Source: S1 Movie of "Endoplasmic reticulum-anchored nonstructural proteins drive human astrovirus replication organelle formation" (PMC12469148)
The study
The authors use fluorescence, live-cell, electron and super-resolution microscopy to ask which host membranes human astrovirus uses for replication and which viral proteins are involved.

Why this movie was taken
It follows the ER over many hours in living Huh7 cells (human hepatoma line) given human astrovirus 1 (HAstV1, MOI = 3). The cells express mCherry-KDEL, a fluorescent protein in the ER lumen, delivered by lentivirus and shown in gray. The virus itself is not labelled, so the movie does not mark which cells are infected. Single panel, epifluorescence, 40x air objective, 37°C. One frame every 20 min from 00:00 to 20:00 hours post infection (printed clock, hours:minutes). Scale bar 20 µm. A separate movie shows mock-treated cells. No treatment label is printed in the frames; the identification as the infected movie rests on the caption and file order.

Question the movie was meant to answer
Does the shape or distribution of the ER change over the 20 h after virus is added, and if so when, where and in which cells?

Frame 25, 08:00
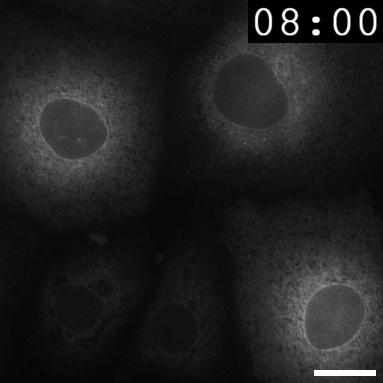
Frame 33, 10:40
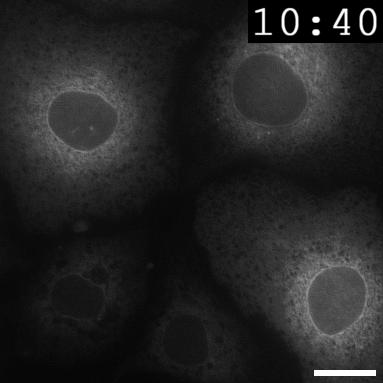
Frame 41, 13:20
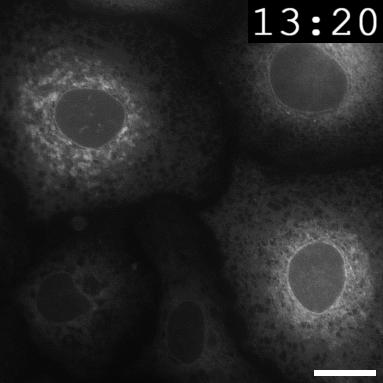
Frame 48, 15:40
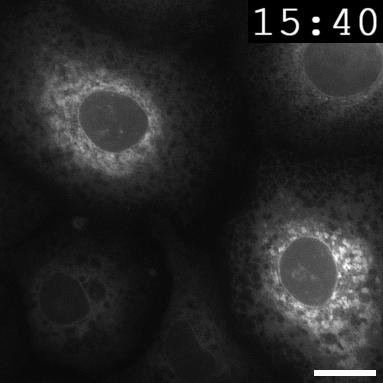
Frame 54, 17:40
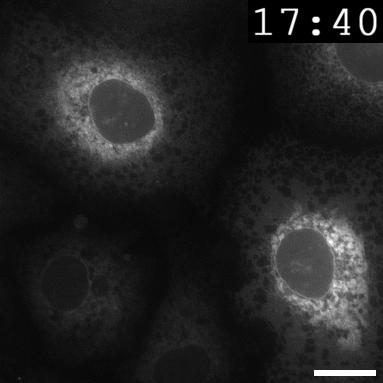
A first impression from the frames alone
ER clumping starts like a switch after a long quiet period, about two hours apart in two neighbours. Seen: both cells keep a fine mCherry-KDEL mesh for more than 11 h while migrating and brightening. Within about 1 h the left cell's mesh becomes coarse patches (11:20 grains, 12:00-12:20 patches), and the lower-right cell does the same from 13:20-13:40. Earlier frames show no gradual coarsening. Inference: a threshold process, such as cooperative membrane zippering once an ER-resident viral protein is concentrated enough, would give a sudden onset and a cell-specific delay. An ER-stress or calcium switch could look the same. Infection is unmarked, and the summary says the mock movie lacks these patches.

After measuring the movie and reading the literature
Two cells' ER clumps steeply, hours apart
In an astrovirus-treated culture, the endoplasmic reticulum of two out of five measured cells stayed even for more than ten hours and then broke into coarse clumps over one to two hours, the second cell starting about two hours after the first.

This movie cannot test a threshold: it has no viral-protein, stress or calcium signal, no replication-blocked control and no second infected field. What it does show is timing, in two of five measured cells.

Both cells keep a fine ER mesh for over ten hours, then turn coarse. I tracked each and measured unevenness of mCherry-KDEL near the nucleus, corrected for brightness. The left cell is flat until a fitted onset at 10.8 h, clearly exceeds baseline at 11:20 and peaks at 13:40. The lower-right cell begins at 12.95 h, clearly exceeds baseline at 13:20 and peaks at 14:40. Across fifteen analysis settings the fitted stagger was 2.0-2.9 h in fourteen; the remaining one gave almost none, although its first clear frame was still seven frames later in the right cell.

The change is real. The patches are obvious by eye, and the one measured mock cell never shows them. Two dim neighbours stay flat, one of them followed only to 13:40. The upper-right cell shows a slight late rise without visible patches before leaving view, so it is unresolved. The right cell sharpens modestly around its onset, and the left cell's outer zone drifts slightly upward beforehand; both count against a perfectly silent wait. Marker overload is unlikely, because the right cell passed the brightness at which the left one clumped about five hours before clumping itself.

'Switch' is too strong. The 10-90% rise takes 1.7 h and 1.2 h. Single frames cannot reveal clumping below about 30% of peak, and two-hour averages still hide 12-15%. Pure exponential growth and steady coarsening fit badly. A delayed start fits best in both cells, but a smooth logistic is nearly as good. A threshold is allowed, not shown.

The paper gives one start, 12 hpi. Its Fig 2B already pictures the stagger: only the left cell is marked at 12:00. S1 Fig shows both cells smooth at 8 and 10 hpi, without appreciable DMVs; sparse DMVs appear at 12 hpi. I found no onset or rise times per cell.

The pattern has precedents: Zika ER clusters that grow and merge, poliovirus single-cell sigmoids with variable starts, and dengue and coxsackievirus single-cell ER imaging. What is new is a pair of astrovirus numbers. The economical reading, an inference, is that each cell carries its own infection delay before steep ER conversion. Testing it needs viral-protein level at onset in many cells, at minute intervals.

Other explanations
1. True threshold or cooperative zippering (about 25%, a sub-hypothesis of the best reading). For: delayed-start saturating fit is best in 2 of 2 cells. Against: a smooth logistic is nearly equal (AICc difference 4.1 left, 1.7 right), the detection floor, 20 min sampling, n = 2, and viral protein never measured.
2. Gradual or purely exponential build-up without saturation. Disfavoured in 2 of 2 cells: exponential AICc -279.8 versus -348.9 (left), -340.6 versus -374.1 (right). Exponential growth that then saturates remains open.
3. ER stress or calcium switch (about 15%, possibly downstream of virus). Untested here; the paper itself leaves open direct action versus ER stress for nsp1a/1.
4. Marker overload (about 4%). Ring mean at onset 68 (left), 84 (right); the right cell passed 68 near frame 24, about 5 h before clumping; 1 mock cell reached about 90 without clumping, though display scaling may differ.
5. Focus, compression or tracking artefact (about 2%). Patches are visible by eye, persist, and begin at different times in the same field; the right cell's modest sharpening cannot create new coarse patches.

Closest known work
Nearest for the event: the source, PMC12469148 (opened): same two cells, one start time of 12 hpi, stagger visible in Fig 2B.
Nearest elsewhere: PMC10754076 (opened, passages): Zika in HeLa with a live ER marker; clusters appear at several sites, grow, merge and converge near the nucleus, with population signals rising rapidly from 16 hpi. Differs in virus; per-cell onset spread was not seen analysed there.
PMC8100109 (opened, passages): poliovirus single-cell GFP curves fitted by sigmoids; start and midpoint appear set by cellular factors, slope mainly by virus. Same time-course form; not an ER readout.
PMC9640912 (opened, passages): dengue, ER marker and protease reporter every 20 min, per-cell half-maximum times; ER intensity, not clumping.
PMC7600424 (opened, passages): coxsackievirus B3, mCherry-KDEL and reporter; peripheral ER collapse coincides with infection signal in single cells.
PMC11915877 (abstract only): JEV NS1 concentrates perinuclear ER.
LEFT AS NEW: only the numbers for astrovirus (onset, 1.2-1.7 h rise, about 2 h stagger, n = 2). 8 searches found no live-cell astrovirus onset study.

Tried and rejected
Gradual perinuclear coarsening before onset: not found in 2 of 2 cells within the detection limit. The quiet period as a perfect null: rejected, because patch texture added at weight 0.3 or less is nearly invisible. Onset as a product of one setting: rejected, 14 of 15 settings agree on the stagger. Constant KDEL-brightness trigger: rejected. Upper-right cell as a late third responder: its small late rise comes with no visible patches, undecided after 15:20. Spread across a cell: left cell, all four sectors rise over frames 35-37; right cell, right side leads; too coarse in time to call a wave. Peripheral emptying as trigger: in the left cell the perinuclear/peripheral ratio rises only from about frames 46-48; the right rises from about frame 40 but its region is affected by the cell edge.

